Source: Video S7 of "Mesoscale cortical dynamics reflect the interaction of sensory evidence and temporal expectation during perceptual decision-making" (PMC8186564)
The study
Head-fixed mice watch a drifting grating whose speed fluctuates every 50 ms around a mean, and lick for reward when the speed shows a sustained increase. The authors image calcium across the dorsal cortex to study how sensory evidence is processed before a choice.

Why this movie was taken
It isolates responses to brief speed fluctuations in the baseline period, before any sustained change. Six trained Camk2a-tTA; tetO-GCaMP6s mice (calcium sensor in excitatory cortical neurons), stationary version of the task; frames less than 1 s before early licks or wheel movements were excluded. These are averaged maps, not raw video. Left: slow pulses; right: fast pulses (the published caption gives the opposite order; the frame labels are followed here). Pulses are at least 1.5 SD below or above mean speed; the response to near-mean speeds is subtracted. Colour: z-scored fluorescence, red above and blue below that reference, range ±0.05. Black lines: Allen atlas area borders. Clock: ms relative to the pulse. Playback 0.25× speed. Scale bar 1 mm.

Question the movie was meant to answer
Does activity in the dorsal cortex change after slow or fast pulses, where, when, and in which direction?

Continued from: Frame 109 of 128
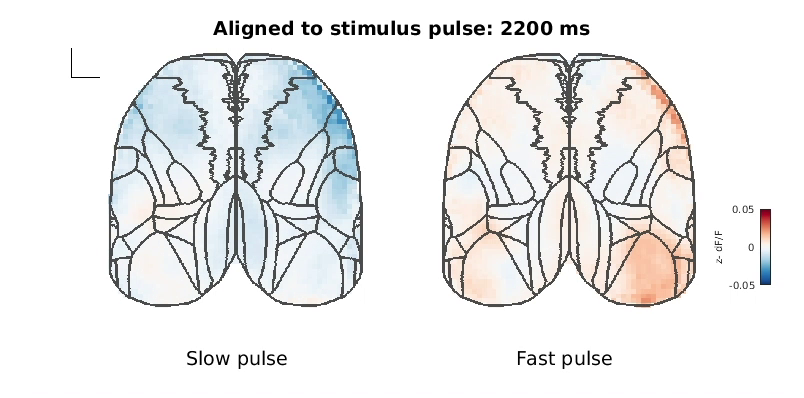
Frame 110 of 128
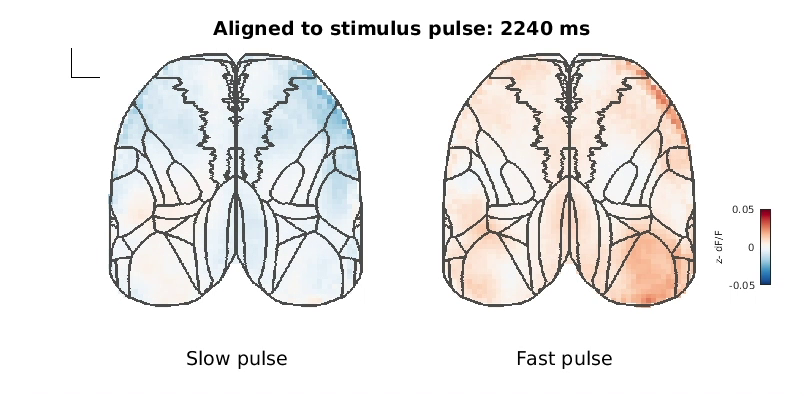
Excitatory activity shifts slightly upward across much of the dorsal cortex in the fast map, more than two seconds after the pulse. Secondary and primary motor cortex, retrosplenial cortex and V1 all brighten a little on both sides between 2200 and 2240 ms, while limb somatosensory cortex moves from slightly below reference to near it. A rise shared by areas with such different roles fits a brief change in arousal or movement better than renewed processing of the pulse. V1 remains more raised in one hemisphere and has no central focus, so its original retinotopic response has not returned.

In the slow map, the deficit along one hemisphere's lateral motor edge eases, as do the neighbouring mouth-related somatosensory and barrel areas, while retrosplenial cortex stays slightly below reference. These neighbours recover together, so part of the dip is probably neural, perhaps linked to face movements, and not only edge noise. One 40 ms step is too little to establish a trend.

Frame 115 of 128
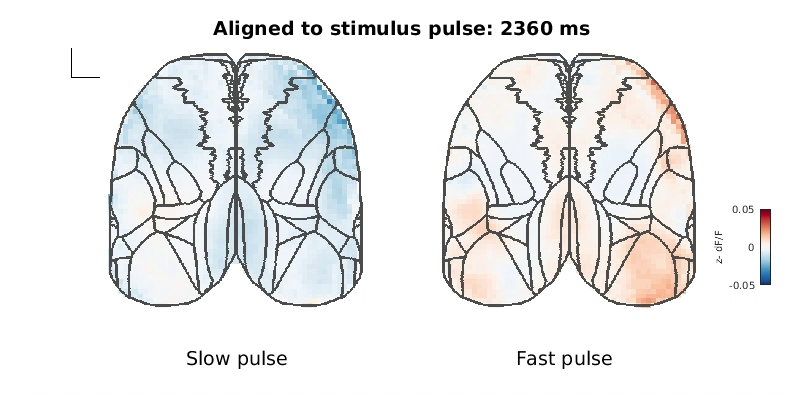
Excitatory activity across the dorsal cortex keeps wavering without a new answer to either pulse. In the fast map, the shared rise reverses by 2320 ms: motor cortex falls to about reference, limb somatosensory cortex dips just below it, and V1 and retrosplenial cortex ease. Motor cortex partly rebounds by 2360 ms, mostly in one hemisphere. Such a short-lived, widely shared rise fits a brief arousal or movement fluctuation. V1 remains lopsidedly raised, without its original focus.

In the slow map, the lateral motor deficit eases until 2280 ms, then deepens again by 2360 ms along with mouth-related somatosensory and barrel cortex on that side. Retrosplenial cortex sinks on both sides at the end, so the dip is not purely orofacial, and a broader change in cortical state probably contributes.

The same lateral motor edge is raised in the fast map. Subtracting the near-mean response cannot alone create these opposite signs, but ongoing activity and edge noise could.

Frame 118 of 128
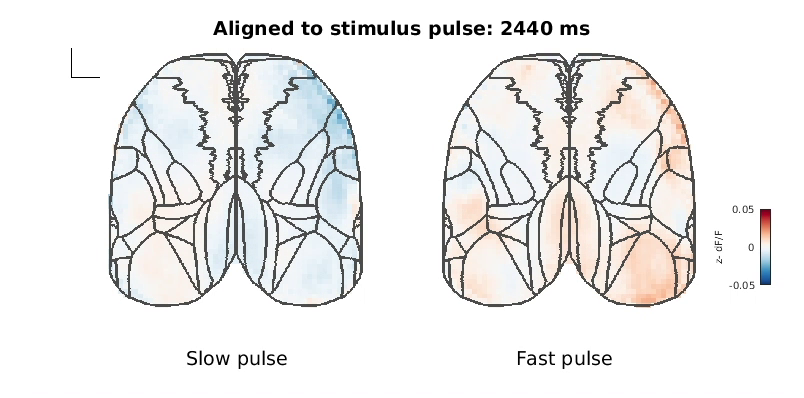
Excitatory activity in the slow map lifts across much of the dorsal cortex, reversing the dip that was deepening at 2360 ms. Secondary motor cortex climbs in steps at 2400 and 2440 ms, reaching reference or barely above near the midline, while primary motor and retrosplenial cortex remain below it but less so. V1 and barrel cortex of one hemisphere edge slightly above reference. Areas with such different roles rising together support a broad change in cortical state, and V1 shows no focal response that would tie it to the pulse. The lateral motor edge of the other hemisphere and its neighbouring barrel cortex stay lowest, so a local component, perhaps linked to face movements, probably persists.

In the fast map, activity along that same lateral motor edge eases toward reference, so the opposite signs I noted shrink from both sides, as expected of passing fluctuations or edge noise. V1 stays lopsidedly raised and retrosplenial cortex slightly so, with little change.

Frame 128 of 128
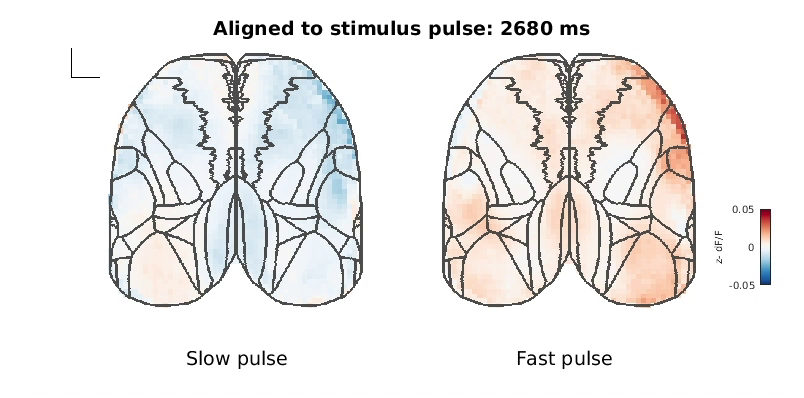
The cortex ends the movie in ongoing fluctuation, with no focal V1 response left in either map. In the slow map, the frontal deficit eases until about 2600 ms, with secondary motor cortex of one hemisphere slightly above reference, then returns on both sides by 2640 ms together with retrosplenial cortex. A shared fall this late fits a change in cortical state better than memory of the pulse.

In the fast map, motor cortex rises on both sides at 2680 ms, most steeply along one lateral edge beside raised mouth-related somatosensory cortex. The shrinking of opposite signs I described there was therefore temporary. Orofacial activity probably contributes, but the extreme rim may be exaggerated by edge noise. V1 stays broadly raised, now less lopsidedly.

Overall, V1's early, bilateral, opposite-signed responses are secure. A weaker response of reversed sign in rostrolateral and anterolateral visual cortex is well supported, and so is the slower frontal rise after fast pulses, whereas a frontal decrease after slow pulses is not established.

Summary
Motion of the grating normally reaches V1 through the retina and thalamus, and frontal motor cortex can use such signals to prepare licking. Here GCaMP6s reports excitatory population activity with a lag and a slow decay.

Before the pulse, the cortex showed only weak, bilateral drifts. V1 responded faintly by 80 ms and strongly by 120 ms, at one focus in each hemisphere, rising after pulses labelled slow and falling after those labelled fast. The rise peaked near 200 ms and the fall near 240 ms. Both halved within about 190–240 ms and were nearly gone by 1000 ms, consistent with brief firing changes followed by calcium settling. From 160–200 ms, rostrolateral and anterolateral visual cortex took the opposite sign, more weakly.

Frontal motor cortex, especially secondary motor cortex, rose from about 200 ms after fast pulses, levelled off near 360 ms and stayed raised while V1 recovered. This trace weakened after 1440 ms and reached reference by about 1720 ms. Later, broad or one-sided fluctuations dominated, probably reflecting arousal, orofacial movement or noise.

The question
The movie answers most of it. V1 clearly responds to both pulses, bilaterally and with opposite signs, from 80–120 ms (frames 25–32). A delayed frontal rise after fast pulses is likely: it grows as V1 recovers (frames 32–37) and persists at 1000 ms (frame 61). A frontal decrease after slow pulses is not established, because it waxes, wanes and deepens late (frames 69–97), and the same territory drifts before the pulse (frame 17).

The published caption reverses the labels, but other movies of the study support the frames: a separate fast-pulse map in stationary mice matches the fast map here, though it may share the same data; V1's speed coefficient is negative and the frontal one positive in trained mice; and V1 dips before rising after large sustained speed increases. Fast pulses therefore most likely lower V1 and raise frontal cortex. The averages show no error estimates or individual mice, and cannot link these responses to choices.

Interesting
1. Frontal motor cortex rises clearly after only one pulse type, whereas V1 responds almost symmetrically to both. Downstream circuits may pass on mainly the sign favouring a lick. The study's speed-coefficient maps show the frontal signal in trained but not naive mice, and recordings in this task found the same dependence on learning (PMC11499283). Moderately sure of the asymmetry, unsure of its cause. Test with graded pulse sizes and silencing of V1 or rostrolateral cortex.

2. The frontal rise outlasts V1's response, holding past 1000 ms. Recurrent firing could retain evidence; recordings in this task found frontal responses outlasting visual ones by several hundred milliseconds, without consistent face or wheel movement after pulses (PMC11499283). Slow calcium clearance or approaching licks could still lengthen the trace here. Fairly sure that it persists, unsure that it is memory. Test with brief frontal silencing, asking whether the trace predicts later licks.

3. Rostrolateral and anterolateral visual cortex takes the sign opposite to V1's from 160–200 ms, several times larger than the pre-pulse drifts, and lasts longer after slow pulses, in one hemisphere past 1000 ms. The same band has a positive speed coefficient in trained and naive mice, so it probably reflects visual tuning rather than learning, and it could feed the frontal rise. Surround suppression or haemodynamic signals remain possible. Fairly sure of the response, unsure of its cause. Test by moving and resizing the grating, with haemodynamic correction and two-photon imaging.

